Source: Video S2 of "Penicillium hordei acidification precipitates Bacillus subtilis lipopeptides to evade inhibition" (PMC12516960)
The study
The authors grow the rhizosphere fungus P. hordei next to the soil bacterium B. subtilis P5_B1 on agar and study how their secreted metabolites (fungal organic acids, bacterial lipopeptides) affect the interaction.

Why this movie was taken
It pairs P. hordei with a B. subtilis mutant defective in lipopeptide production. The text cites it for two mutants, sfp (impaired in non-ribosomal peptide synthesis) and srfAC ΔppsC (no surfactin or plipastatin); the handwriting on the plate may read sfp, but this is unsure. One whole Petri dish is seen, with two inoculation spots (about 2.5 cm apart in the methods); the left appears to be the fungus and the right the bacterium, inferred from the frames. The agar appears to be potato dextrose agar with bromocresol purple, set to pH 7: purple above pH 6.8, yellow below pH 5.2. Co-cultures were kept at 25°C. Frame interval and total time are not stated; there is no clock or scale bar.

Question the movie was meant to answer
How do the two colonies and the colour of the medium change over time when the bacterium cannot make these lipopeptides?

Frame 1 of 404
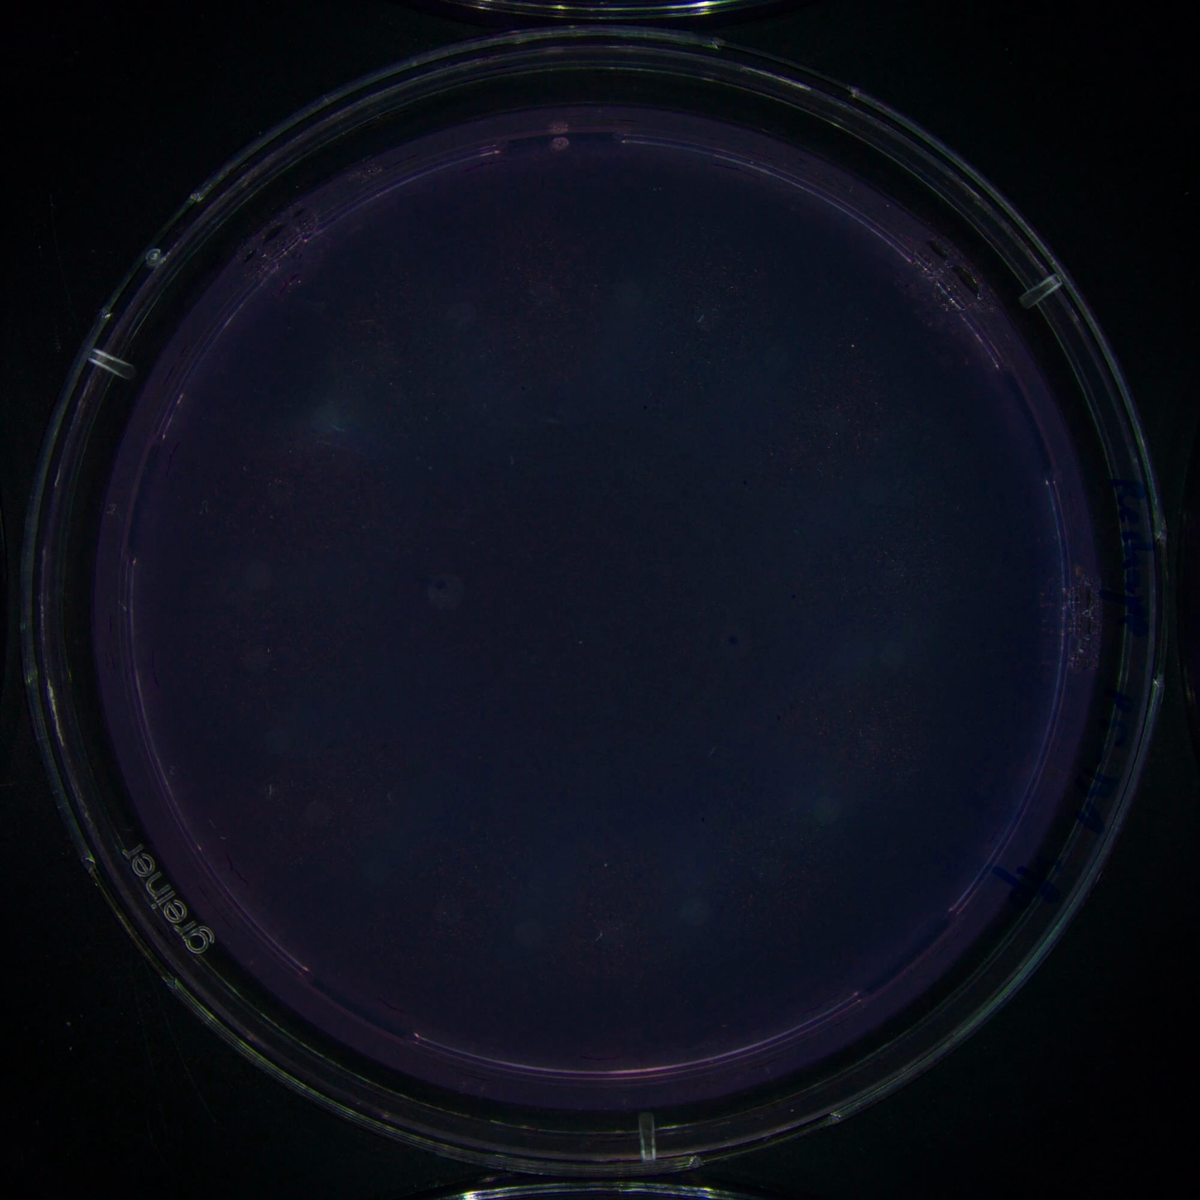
Two soil microbes share this agar plate: the filamentous fungus *Penicillium hordei*, apparently the left spot, and a *Bacillus subtilis* P5_B1 mutant, apparently the right. Fungal spores swell, germinate and extend hyphae from their tips, and many penicillia export organic acids as they consume sugar. *B. subtilis* divides into a dense colony embedded in matrix. In the wild type, surfactin lowers surface tension and helps the colony spread, while plipastatin, a fengycin-type lipopeptide, can damage fungal membranes. This mutant should lack both. The last word of the label is best read as sfp; Sfp activates all the non-ribosomal peptide synthetases, so its loss would also remove bacillaene and the siderophore bacillibactin [PMC8573961]. Bromocresol purple dissolved in the agar reports the local pH, so the plate can reveal who acidifies the medium, how far acid diffuses, and whether a bacterium without these weapons still resists or alters the fungus.

At present neither partner has made a visible colony. A faint disc with a dark point marks the left spot, and a dark point inside a much fainter disc marks the right; these are probably footprints of the inoculum drops and marks of the pipette tip rather than growth. The indicator is in its basic form across the whole plate, with no acid halo, so the agar still seems near its starting pH of 7. Cells may already be active, but too few to detect at this scale.

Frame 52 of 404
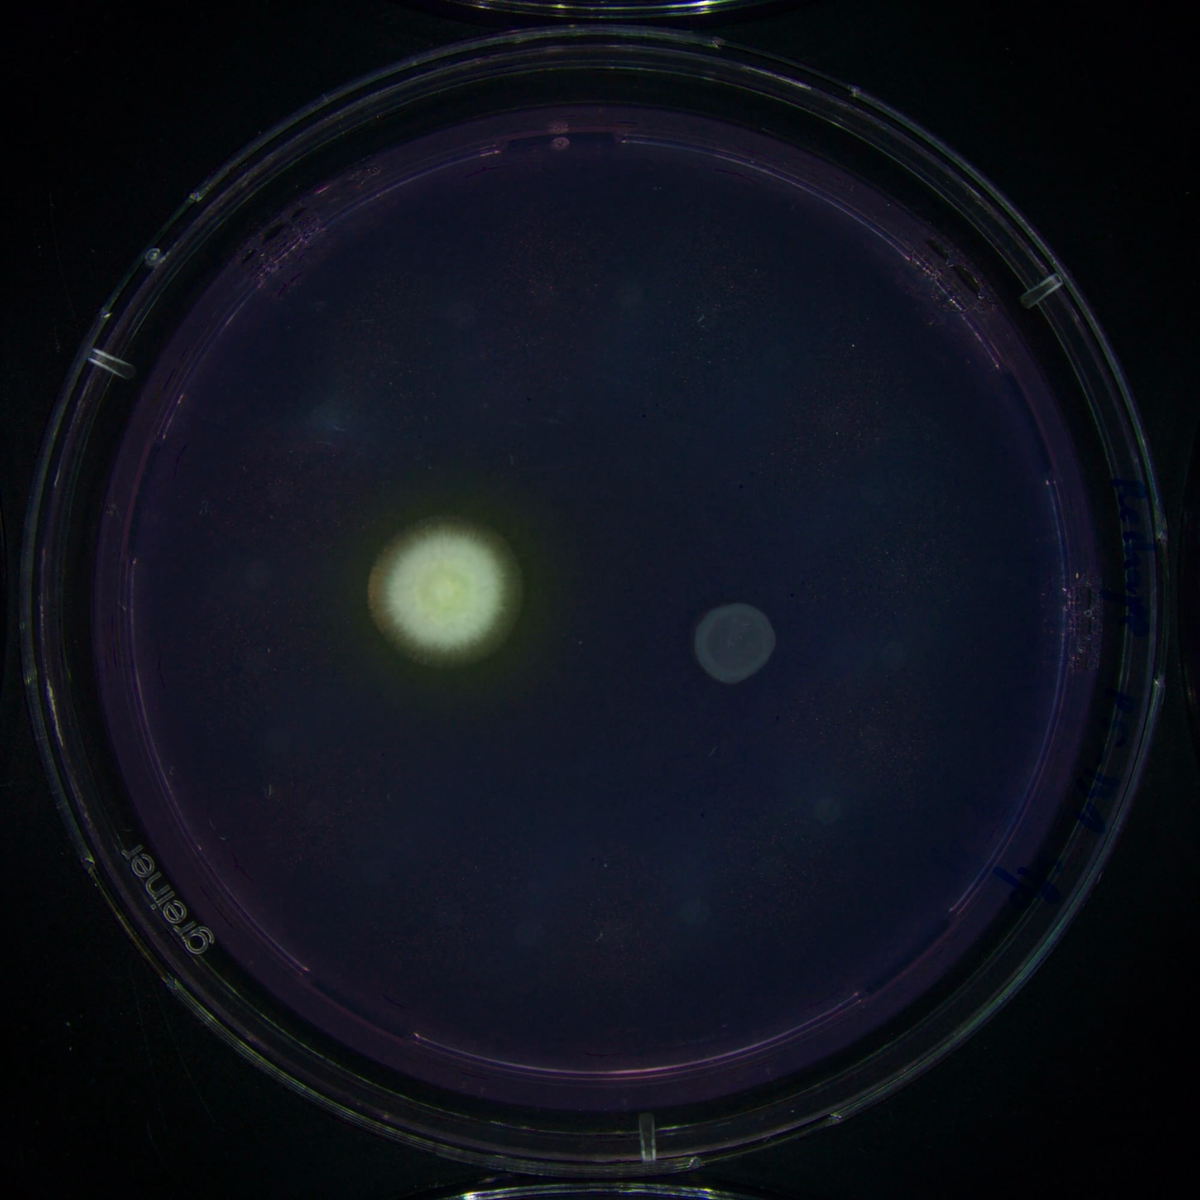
Both organisms have established colonies, and only the fungus is visibly acidifying its surroundings. The bacterial mutant came up first, as a disc by about frame 12, roughly ten frames before *P. hordei* made visible mycelium, as expected if dividing cells outpace spores that must first germinate. On the left, the fungus then filled its inoculum spot and spread outward as a dense, opaque mat with a thinner fringe, overtaking the bacterium in size. That fits tip-growing hyphae exploring the edge while branching and aerial hyphae thicken behind them.

A faint acid halo follows the mycelium from about frame 40 and widens beyond its edge by this frame, so the indicator is leaving its basic form where no hyphae are visible. Diffusible organic acids probably account for this, perhaps with protons released during nutrient uptake; the dye cannot separate them. The yellower colony centre could be acidified agar, pigment or early sporulation.

The bacterial mutant is now a flat, translucent colony about half as wide as the fungus with its fringe, so loss of lipopeptides has not prevented some spreading. The agar around it remains basic. A gap still separates the partners, and the fungal edge facing the bacterium shows no clear inhibition.

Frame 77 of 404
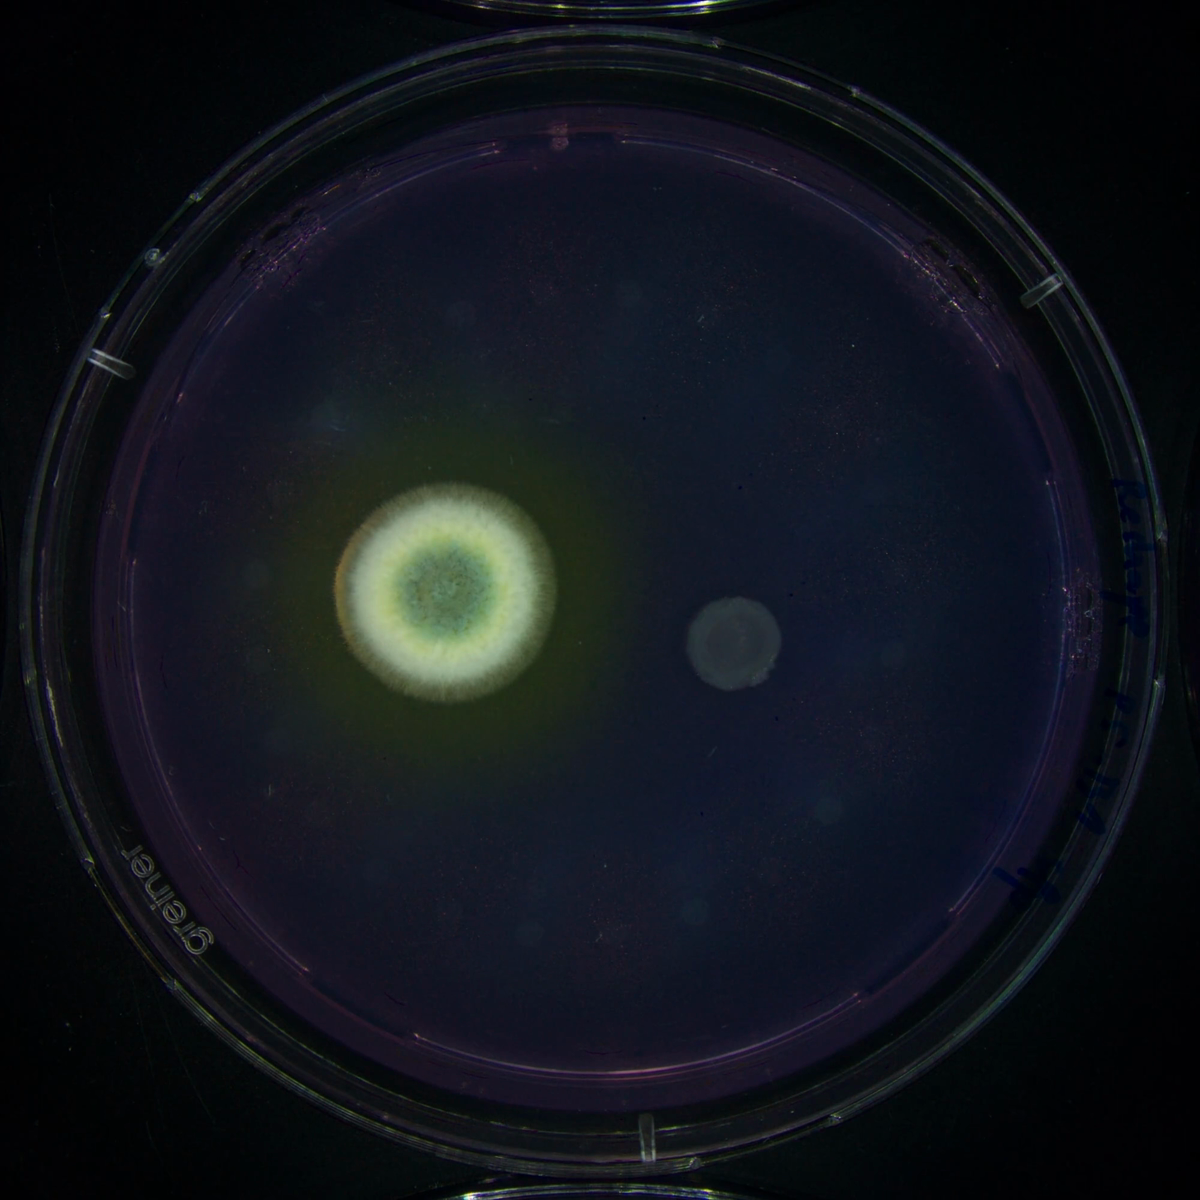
*P. hordei* is now running two programmes at once: hyphal tips extend the margin while the older centre apparently turns to making conidia. The colony has widened by nearly half. A pigmented patch appears in its middle early in the interval, then darkens and spreads outward behind the pale young mycelium. In other penicillia, conidiation follows colony age and exposure to air, with pigment deposited in the spore walls. The yellower tone noted earlier was therefore probably an early stage of this maturation, since a similar band now rings the pigmented zone.

The fungus keeps exporting acid faster than the agar can buffer it, so the indicator's acid halo has spread well beyond the hyphae and most of the way to the bacterium, where the agar still looks basic.

The bacterial mutant has expanded only slightly, with a slightly uneven edge. The gap has narrowed by roughly a quarter, mostly through fungal growth, and the fungal margin remains round, showing no detectable inhibition at this distance.

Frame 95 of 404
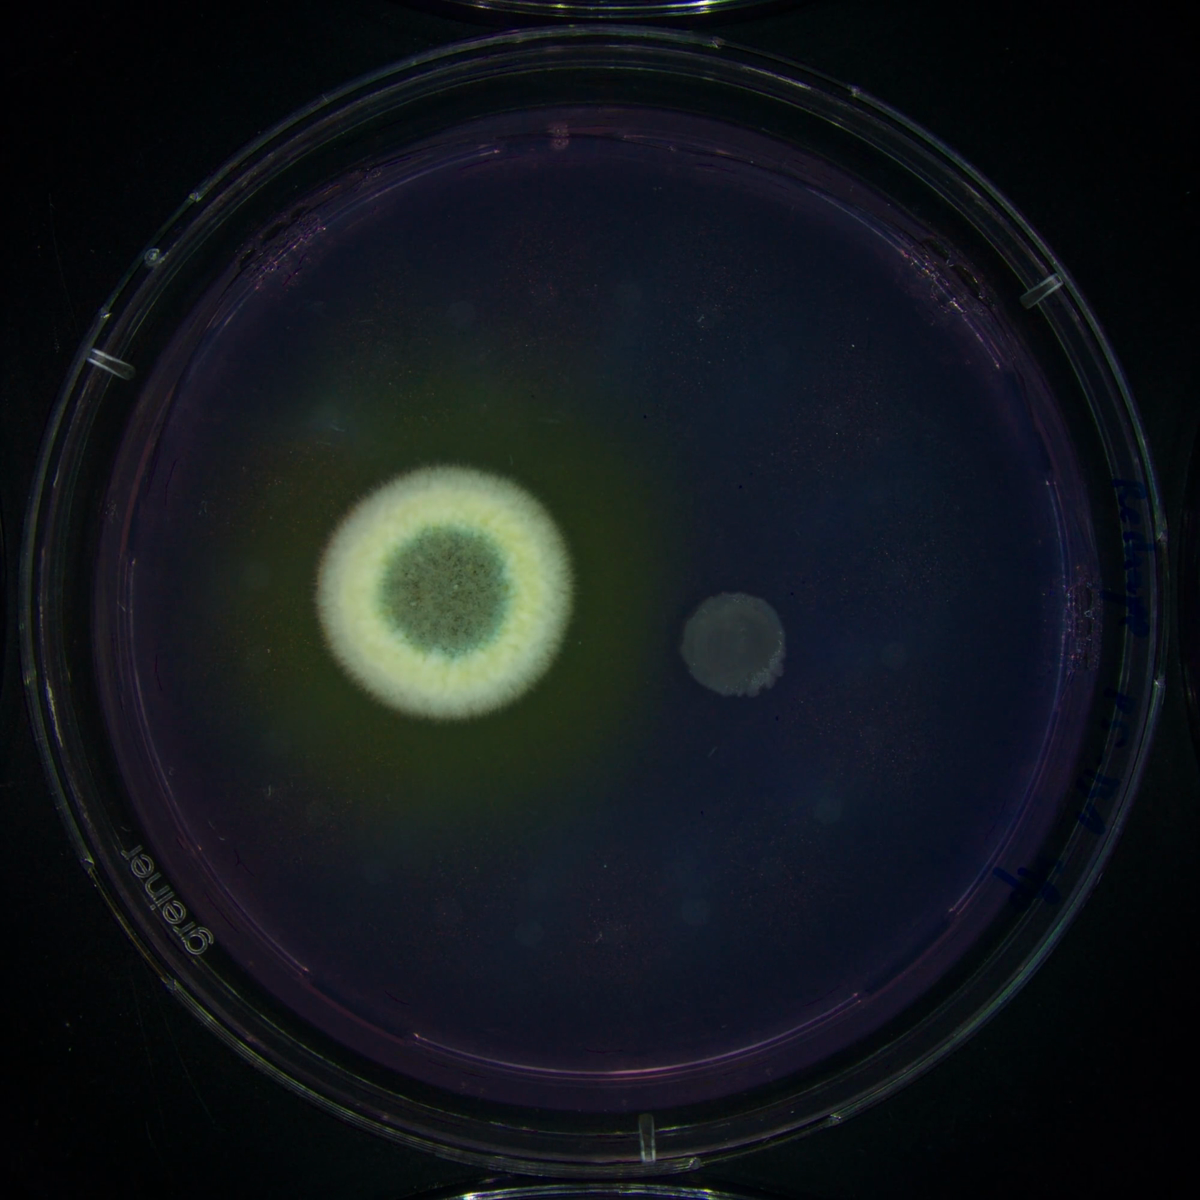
*P. hordei* is maturing from the centre outward faster than its margin advances. The colony widens steadily by about a sixth, while the pigmented, presumably conidiating centre widens by roughly a third and turns from blue-green to a duller grey-green, consistent with conidia accumulating and maturing. The sparse fringe of leading hyphae has nearly disappeared beneath dense pale mycelium, so branching and aerial growth have probably caught up with the tips.

Fungal acid continues to outrun the hyphae: the indicator's acid halo now reaches about the near edge of the bacterial colony, while agar on its far side still looks basic. The two sides of the bacterium therefore probably experience different pH.

The mutant still expands slowly, by about a tenth, and small lobes form on its edge away from the fungus. Faster-growing sectors or local matrix production could explain them; a response to acid cannot be inferred. The fungal margin facing the bacterium remains round, so there is still no visible inhibition as the gap closes.

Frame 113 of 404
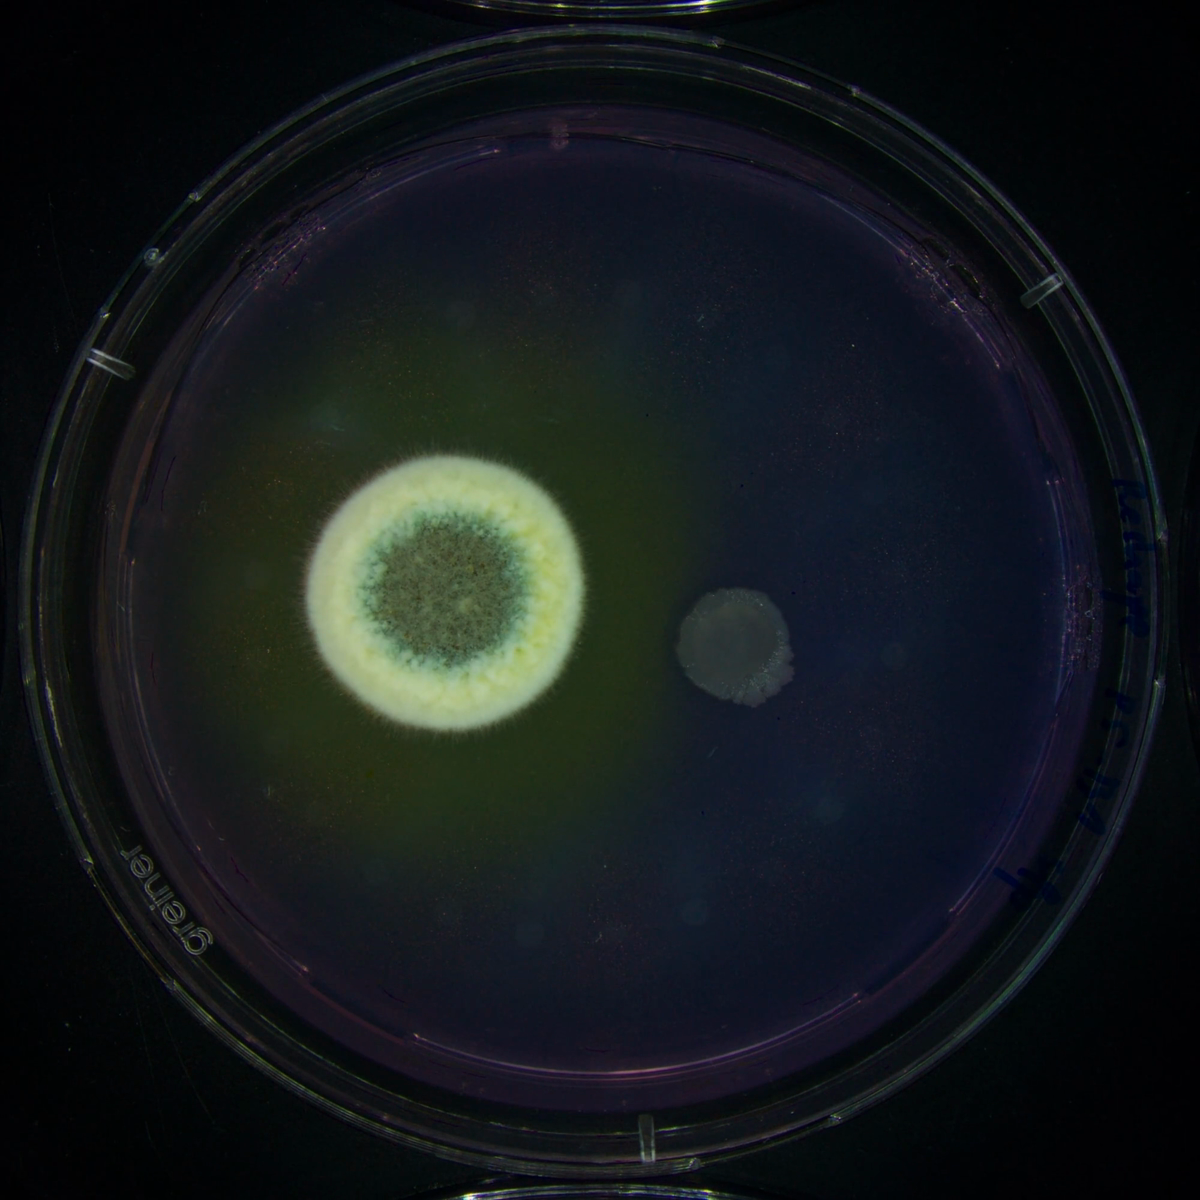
*P. hordei* keeps shifting from expansion toward sporulation: the colony widens by only about 8%, while its pigmented, presumably conidiating centre widens by nearly a third, so the pale young ring narrows. The front of this zone turns from a fairly smooth border into blue-green tufts reaching into the pale mycelium, suggesting that conidiophores mature in local clusters rather than all at once. Behind it, the centre becomes browner-grey, as expected if spore walls are ageing and gaining pigment. The ring also yellows, perhaps from secreted pigment.

The acid halo broadens around the fungus but barely advances at the bacterium, where the agar still looks basic. Ammonia release or acid uptake by the bacteria could neutralise acid there, though dilution and agar buffering might suffice and the halo's edge is diffuse.

The mutant widens by roughly a tenth, with its lobes enlarging on the side away from the fungus. The fungal margin facing it remains round, so inhibition is still not evident.

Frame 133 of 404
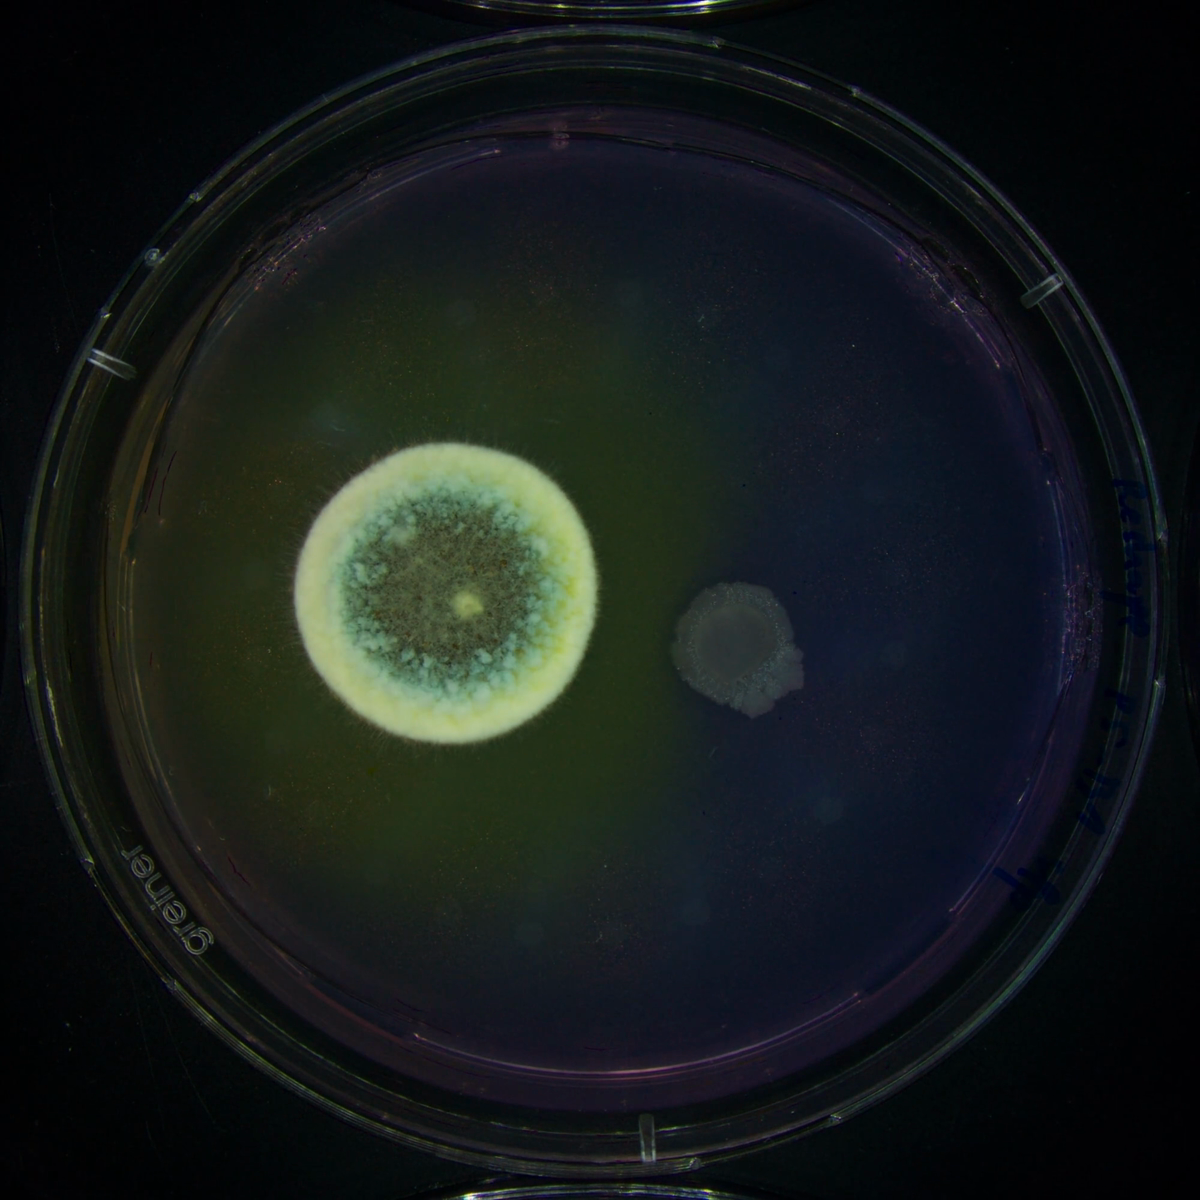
*P. hordei* remains committed to sporulation while its rim still advances: the colony widens by about 9% and the pigmented, presumably conidiating zone by over a quarter. The blue-green tufts at the front become coarser and more numerous as the brown-grey centre expands behind them. Because *P. hordei* is known to bundle its conidiophores into fascicles, these tufts may be such bundles, though this scale cannot resolve them. Within the old centre, one pale yellow tuft appears early and enlarges steadily; it could be renewed, still sterile aerial growth fed by recycled nutrients, a non-sporulating variant, or an exudate.

The acid halo spreads toward the dish wall behind the fungus, yet still stops near the bacterium's facing edge. That persistence keeps local neutralisation possible but does not prove it.

The mutant widens by about an eighth, mainly through its far-side lobes, and develops a paler rim around a darker interior, perhaps from differences in cell density or matrix. The gap shrinks by about a fifth, with no visible inhibition of the fungal margin.

